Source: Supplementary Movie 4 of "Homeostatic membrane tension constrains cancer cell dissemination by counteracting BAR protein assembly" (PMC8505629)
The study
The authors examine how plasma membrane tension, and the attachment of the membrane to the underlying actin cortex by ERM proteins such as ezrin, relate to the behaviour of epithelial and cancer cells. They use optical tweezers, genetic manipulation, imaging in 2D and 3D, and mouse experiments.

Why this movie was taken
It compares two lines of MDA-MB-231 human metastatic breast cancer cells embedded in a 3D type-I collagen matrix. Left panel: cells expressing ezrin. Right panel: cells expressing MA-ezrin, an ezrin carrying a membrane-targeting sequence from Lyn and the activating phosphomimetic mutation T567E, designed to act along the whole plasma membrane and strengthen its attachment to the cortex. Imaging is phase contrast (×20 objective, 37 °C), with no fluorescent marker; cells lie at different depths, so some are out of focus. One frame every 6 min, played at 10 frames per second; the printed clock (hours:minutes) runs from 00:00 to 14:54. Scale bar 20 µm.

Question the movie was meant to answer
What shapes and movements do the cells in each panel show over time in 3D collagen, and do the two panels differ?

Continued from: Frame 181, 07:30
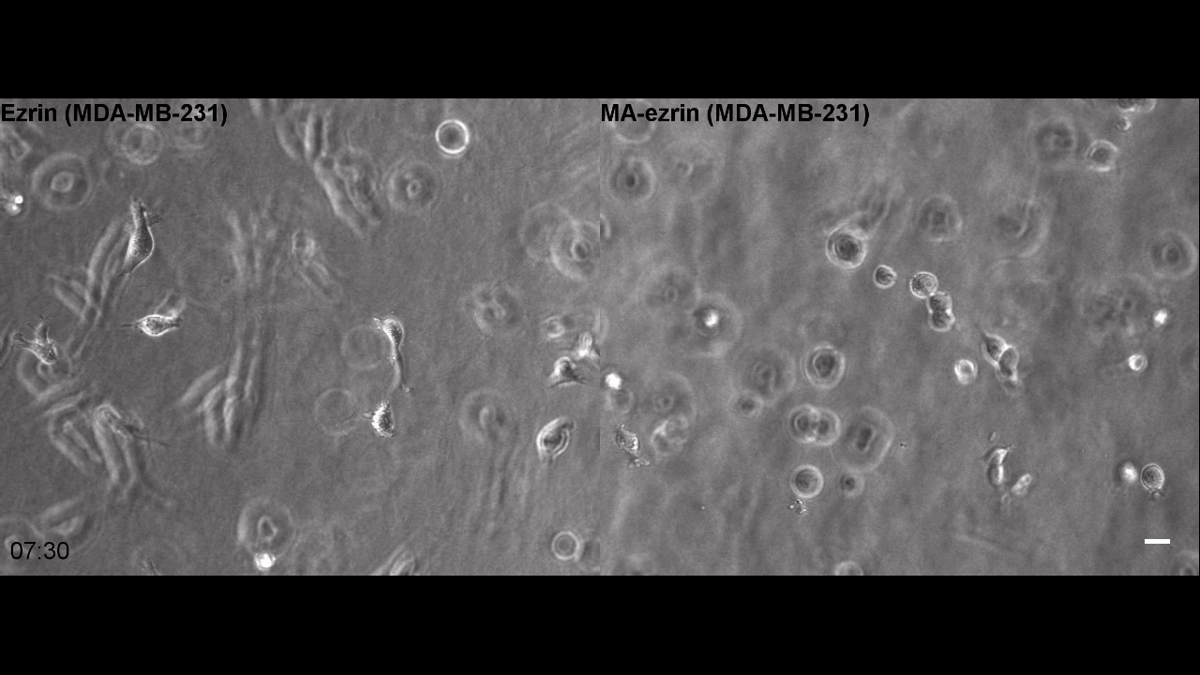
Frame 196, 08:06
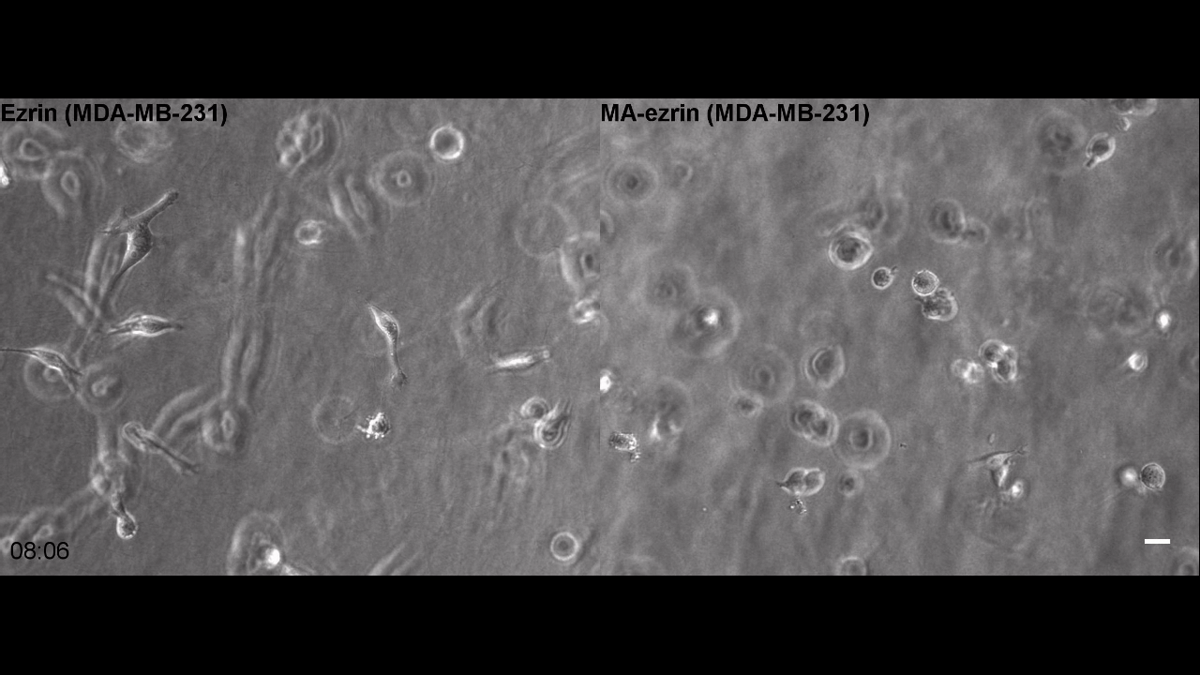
Ezrin cells keep re-polarising, and pulling in one end is often followed by growth at the other. By 07:42 the central cell has withdrawn the process that pointed at its granular neighbour and turned its front to the opposite side. It then extends at both ends to about 90 µm by 08:00 before one end shortens. Near the panel boundary, a rod-shaped cell travels about 35 µm between 07:42 and 08:06, shortening behind a ragged front before re-lengthening, as adhesion and actomyosin pulling would produce. Its bent neighbour compacts and comes to lie beside the oval cell below. The many-pronged cell settles into one spindle, so one axis has won, and the pear-shaped cell regrows a long process.

One round MA-ezrin cell becomes two equal bodies between 07:30 and 07:36, probably by division, and this doublet is pointed by 08:06. The daughters of the 07:06 division keep spreading: the upper one grows processes at both ends and spans roughly 40 µm by 08:06. The angular pair rounds up, and a round cell near the far upper edge tapers. These changes still yield little travel.

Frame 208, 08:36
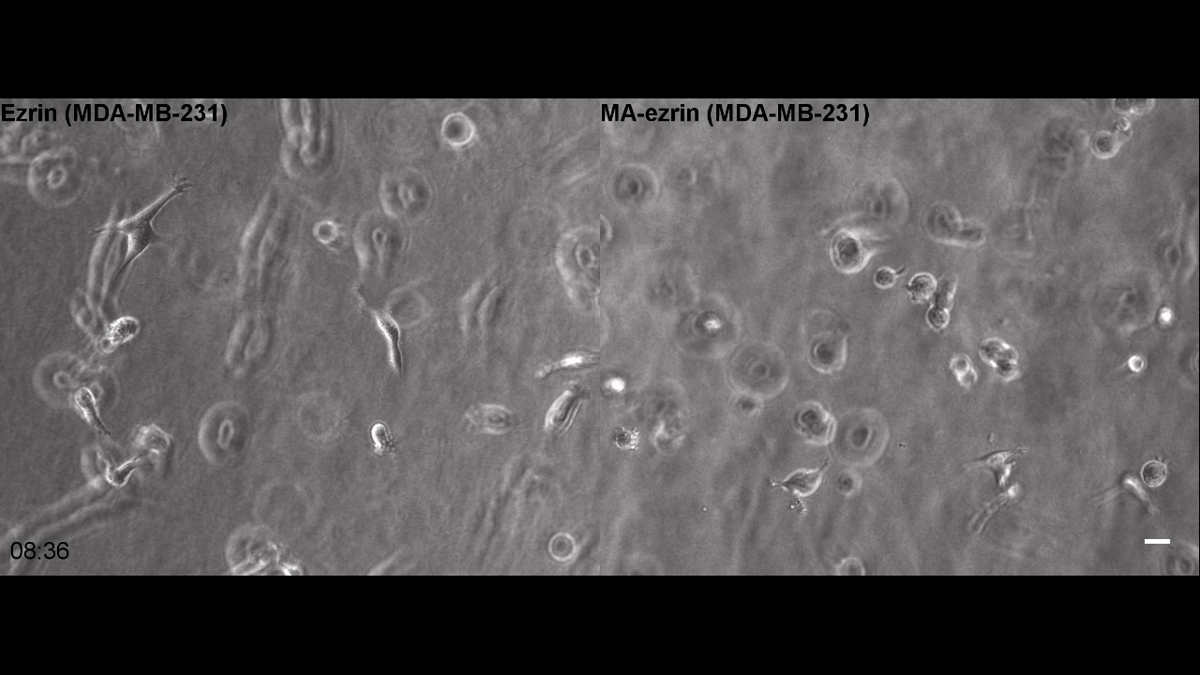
Ezrin cells let go quickly and re-extend more gradually. The spindle just below the branched cell holds its shape at 08:12 but is a rough-surfaced oval by 08:18, almost in place, so the polarity it had gained was temporary. Its neighbour draws in its long process over 08:12–08:24 while its opposite end tapers ahead, carrying the body roughly 50 µm: rear release coupled to a persistent front. The rod-shaped cell near the panel boundary reverses, compacting by 08:18 and travelling about 45 µm back the way it came before re-elongating by 08:36, so its front and rear have swapped, perhaps within one fibre track. Below it, two adjoining cells part, so their contact was not lasting. The slender forked cell arches and rounds after 08:24 as a neighbour climbs and extends toward it; whether they touch is unclear in depth.

More MA-ezrin cells now elongate: two small bright cells become streak-like by 08:30–08:36, and the pronged cell sharpens. Most still stay put, so restraint is partial, and late spreading or loss of expression could explain the exceptions.

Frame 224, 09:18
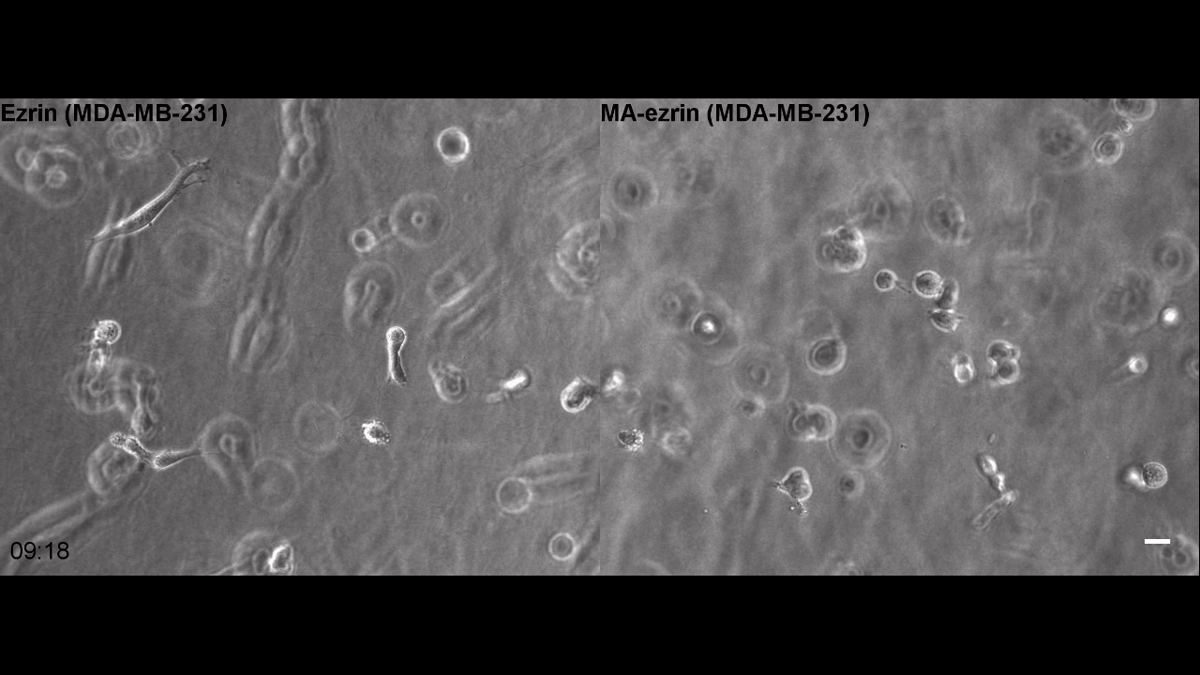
The central ezrin cell is reversing which end pulls and which end pushes, a full polarity cycle in about 40 min. Its lower process recoils roughly 30 µm within 6 min, regrows from 08:48 and forks by 09:00. The upper process is then pulled in by 09:06, a side prong disappears by 09:18, and the cell ends club-shaped with its body about 30 µm ahead. Actomyosin probably draws in whichever end has the weaker fibre grip, while the surviving prong becomes the front. The upper branched cell draws a side lobe into its body by 09:00, becoming one spindle that advances about 20 µm behind a forked tip. Near the panel boundary, the rod-shaped cell reverses again, travelling about 45 µm and compacting, while the bent cell also compacts. The small granular cell keeps the bleb-studded surface it has shown since the start, although ezrin overexpression reduces blebbing in other cells [PMC9337749].

MA-ezrin cells again lose shape without travelling: the pronged cell shortens, an elongated one rounds by 09:00, and the far-edge streak becomes compact by 09:18. Last interval's elongations were therefore partly transient.

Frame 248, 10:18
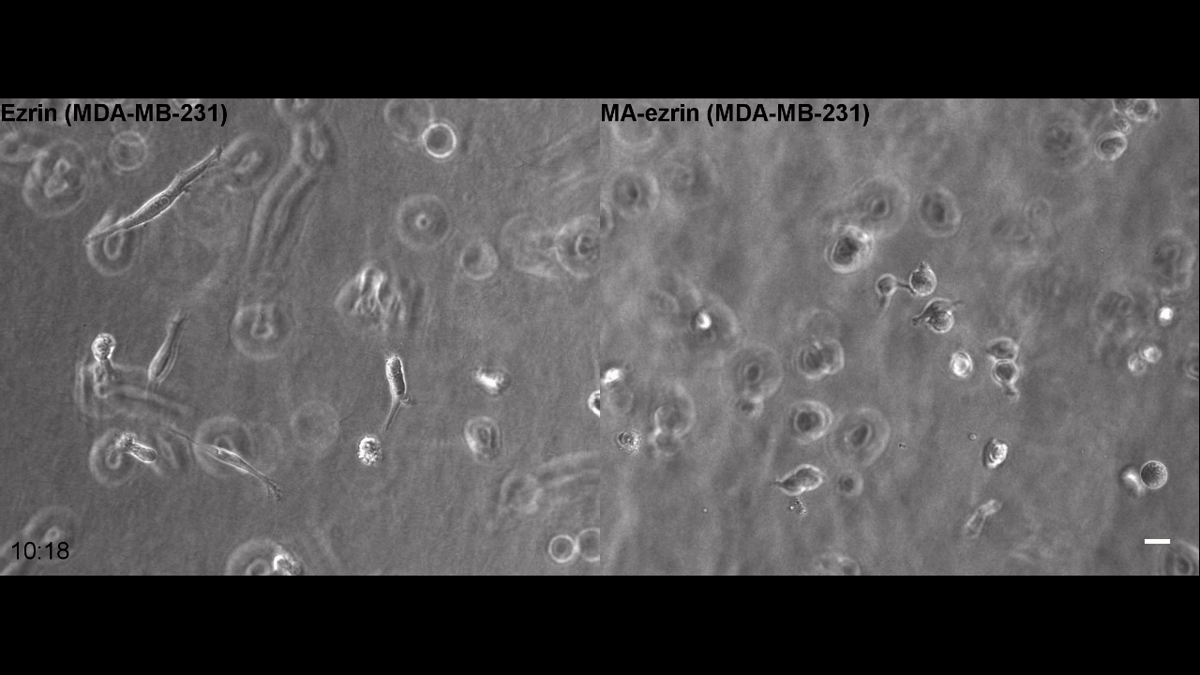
Ezrin cells are completing protrude-then-release cycles that move whole bodies. A defocused oval between the central cell and the panel boundary stretches from 09:36 into a spindle of about 80 µm by 10:06. By 10:18 it is compact at its leading tip, roughly 50 µm from its start, so the front held while the rear let go. The central cell shortens, re-extends from 09:54, then draws in its rear and sends a forked process toward the granular neighbour, keeping the polarity it had just gained. That neighbour remains bleb-studded while its outline shifts, as it has all along, fitting persistent membrane–cortex detachment, though slowly declining health could look similar. Two spindles also sharpen at lower left, probably by changing depth.

MA-ezrin cells change shape more than they travel: the pronged cell becomes a short spindle and a neighbour grows points at both ends, whereas the far upper cell elongates from 09:36 but rounds by 10:18, and a lower elongated cell compacts after 10:06. A round far-edge cell becomes two smaller bodies between 10:06 and 10:12, probably by division. Membrane attachment, if responsible, restrains productive migration without abolishing protrusion or proliferation.

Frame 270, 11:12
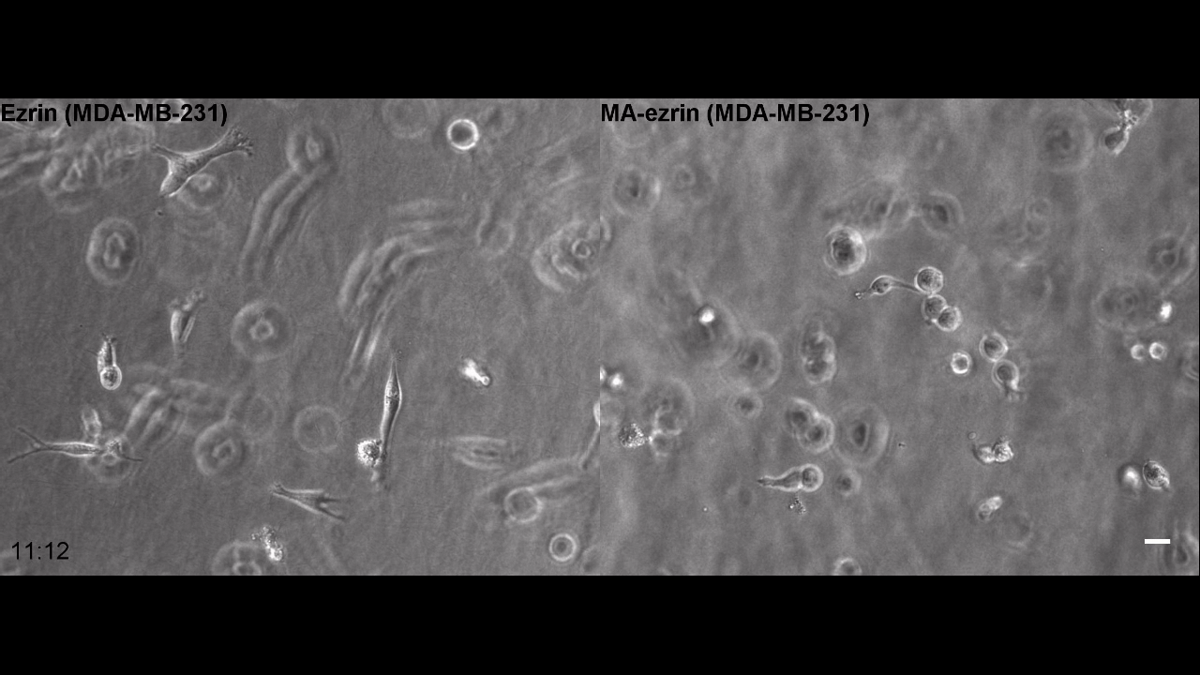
Ezrin cells are again turning one strong front into whole-body travel. The long upper spindle keeps its rear anchored until 10:42 while its leading tip branches. By 10:54 that rear has been drawn up roughly 70 µm into a broad body behind a fan of prongs, as expected when actomyosin tension overcomes rear adhesion while the front grips fibres. The forked lower spindle does likewise, compacting by 10:42 and re-elongating about 60 µm away. Below the bright tailed cell, a short cell rounds by 10:24–10:30, sprouts fine spikes on one side, then extends from that side into a spindle: small protrusions came first and set the new axis. The central cell reaches its granular neighbour and extends past or over it.

MA-ezrin cells protrude while their bodies stay put. One of the cells that arose at 07:36 grows a tail, so that it and its round sister together span about 65 µm by 10:54–11:00, then shortens by 11:12. A pointed outline rounds and resolves into two touching bodies by 11:12; it was already two cells in the first hour, so they have probably turned side by side rather than divided. Another cell elongates, then rounds again.

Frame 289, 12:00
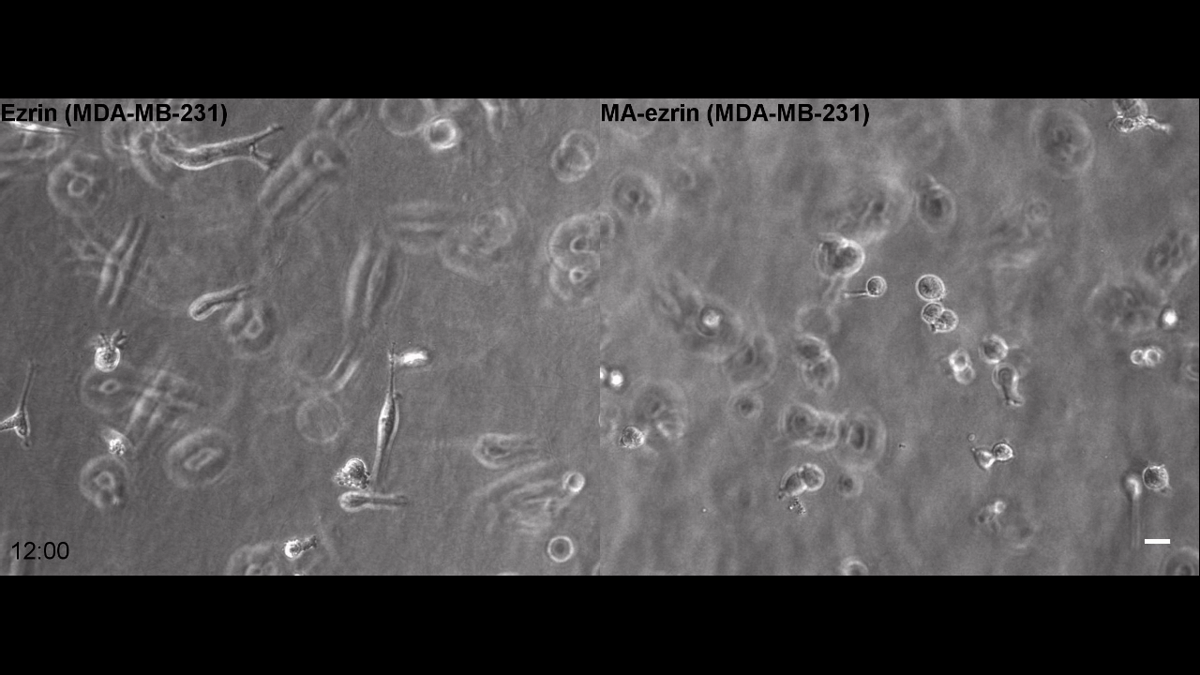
Ezrin cells are turning onto new axes, not just advancing along old ones. The forked spindle at the far edge is drawn up into a compact body by 11:30, then extends almost at right angles from 11:42 and has a long process by 12:00. Contractility probably erased the old polarity before a new protrusion gripped differently oriented fibres. The lower forked cell folds and compacts by 11:30, re-extends by 11:42, and ends about 50 µm away. The small bright cell travels similarly far, passing through rod and lobed forms to reach the central spindle's tip. That spindle's side prong appears around 11:24 and is gone by 11:30, while its long process persists and forks: one axis suppresses its competitor. Its rough-surfaced neighbour still changes outline, arguing against simple death.

Most MA-ezrin cells hold position. The long-tailed cell retracts and rounds against its sister by 11:24, another draws in its long process but keeps a thin tail, and a pointed cell rounds by 11:48. One nearby cell, however, grows a tail of at least 40 µm with little body travel. A single round outline becomes a doublet by 12:00; two touching cells lay there at the start, so one emerging from behind the other is likelier than division.

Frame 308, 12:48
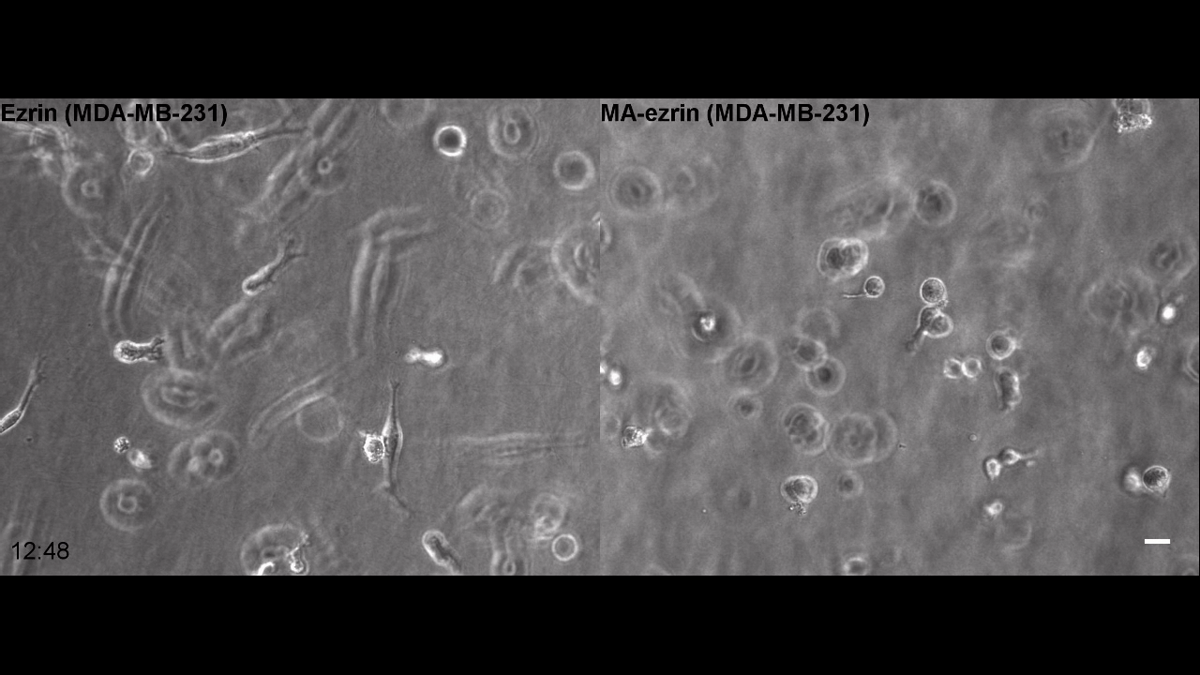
Ezrin cells are resolving competition between protrusions, and the winner sets the direction of travel. The cell below the central spindle folds into a V by 12:24, keeping two arms until 12:30. One arm is gone by 12:36, and the body follows the other, ending about 65 µm away. Probably the arm with weaker fibre grip was drawn in by actomyosin. A folded cell higher up goes through a similar hairpin, straightens by 12:24 and advances about 45 µm. The pronged cell stretches into a spindle, recoils between 12:30 and 12:36, then becomes a club with its prongs on a new side. The rough-surfaced cell shifts about 25 µm to lie against the central spindle, by crawling or by being dragged.

MA-ezrin bodies again barely travel: one round cell points briefly at 12:36 and re-rounds, while its neighbour and a lower pair grow short processes. A far-edge doublet and a lower one pack almost into single outlines by about 12:36–12:48, as touching cells do when they turn or slide over each other in depth, while another pair draws clearly apart. These cells shuffle against their neighbours more than they migrate through the collagen.

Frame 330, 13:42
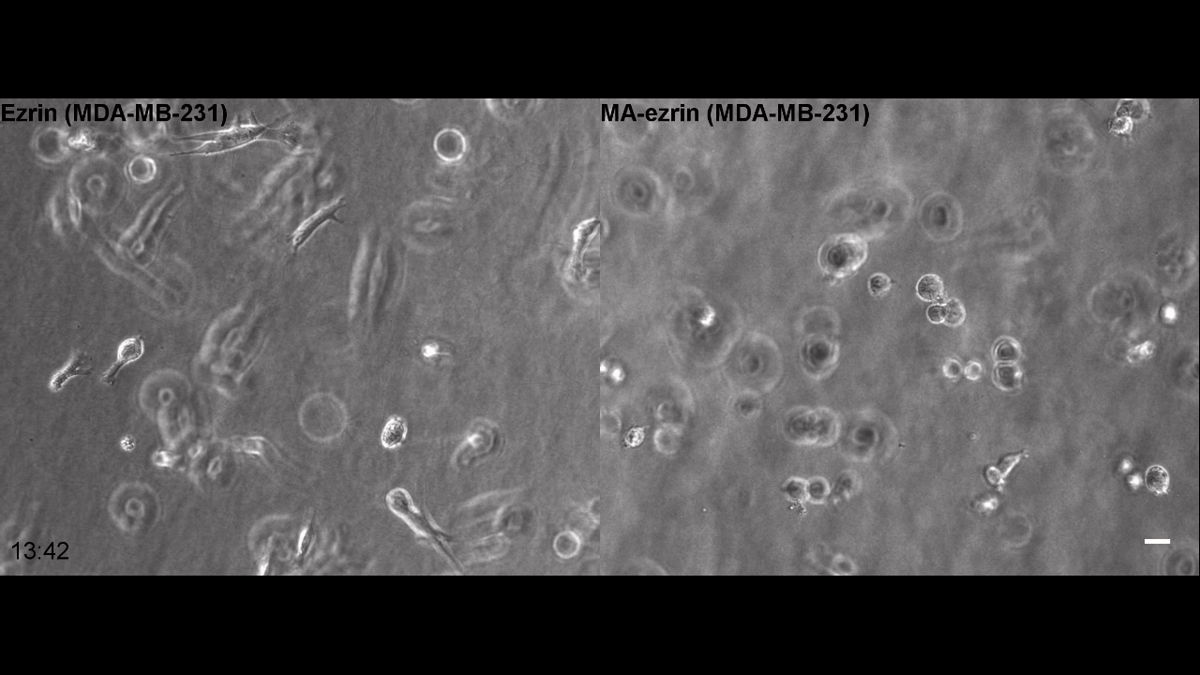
Ezrin cells are spending traction stored in long, stretched bodies, recoiling fast and then moving off. A defocused horizontal spindle beside the central cell collapses from about 110 µm to an oval within 6 min (by 12:54) and stays compact until at least 13:30, consistent with sudden adhesion failure under actomyosin tension. The central spindle is slower: it lengthens its upper process at 12:54, draws it in from 13:00, and by 13:12 appears as a round-ended body with a forked front below its former position. A thin rear process briefly reaches back, then is gone by 13:42, although overlap with a lower cell blurs the identities. The rough-surfaced neighbour is left behind, so their contact was not a lasting bond. The upper club advances about 55 µm.

MA-ezrin cells mostly lose processes while staying put: the long tail is gone by 13:12, and an elongated cell rounds against its neighbour, making a doublet without division. A lower outline shows two bodies again by about 13:30; these are the two cells that arose at 07:36, coming back side by side rather than dividing.

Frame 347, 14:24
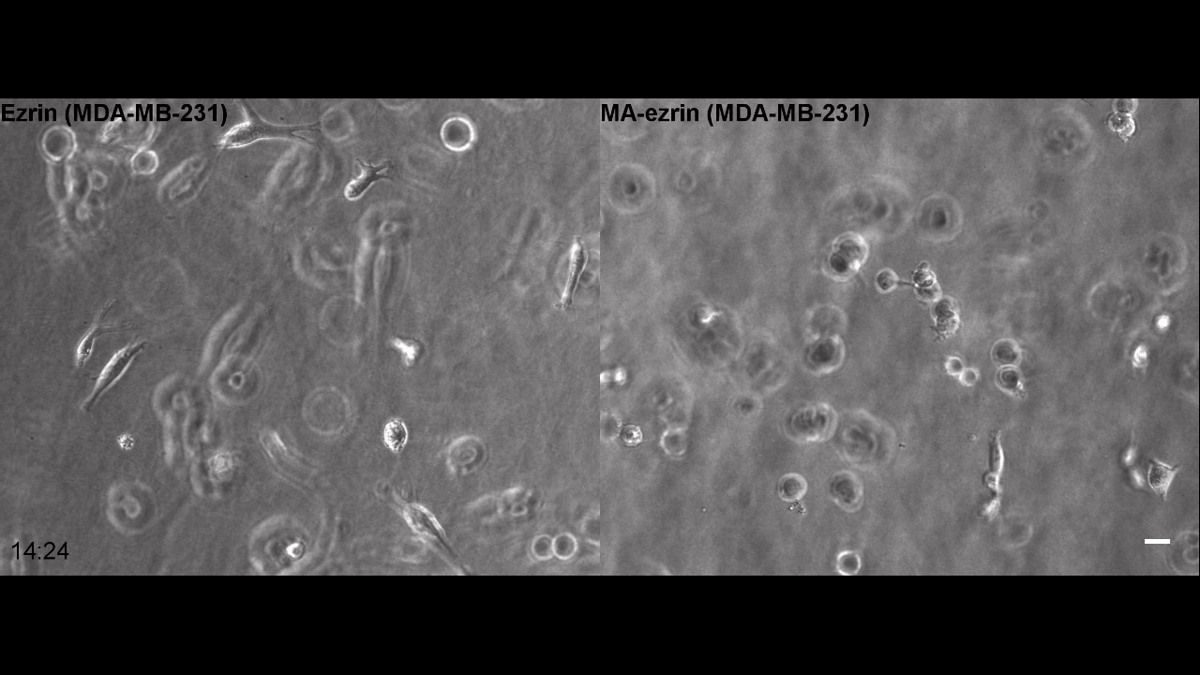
Ezrin cells are resolving touching, competing protrusions into separate polarised bodies. At the far side, one cell folds into a V and extends an arm to its club-shaped neighbour by 13:54. They remain close or overlapping until 14:06; by 14:24 that arm is largely gone, the cell keeps a forked process on its other side, and the club has become a 70 µm spindle. Actomyosin probably drew in the losing arm, and the brief contact formed no lasting bond. The upper cell advances about 50 µm, shortening behind a front that is branched by 14:24. A rounded, defocused ezrin cell crosses a stationary round one at another depth, travelling about 35 µm between 13:54 and 14:24, so cells in this line can move even when they look round.

More MA-ezrin cells protrude now: one sends a thin process to a neighbour by 14:18, the formerly tailed cell stretches into a spindle, and a far-edge round cell becomes pronged. One cell of the lower pair moves roughly 25 µm from its sister by 14:18, a rare displacement, and a large smooth round cell splits into two blebbing lobes by 14:24, probably dividing. The restraint is neither complete nor permanent, though heterogeneous MA-ezrin levels could explain these exceptions.

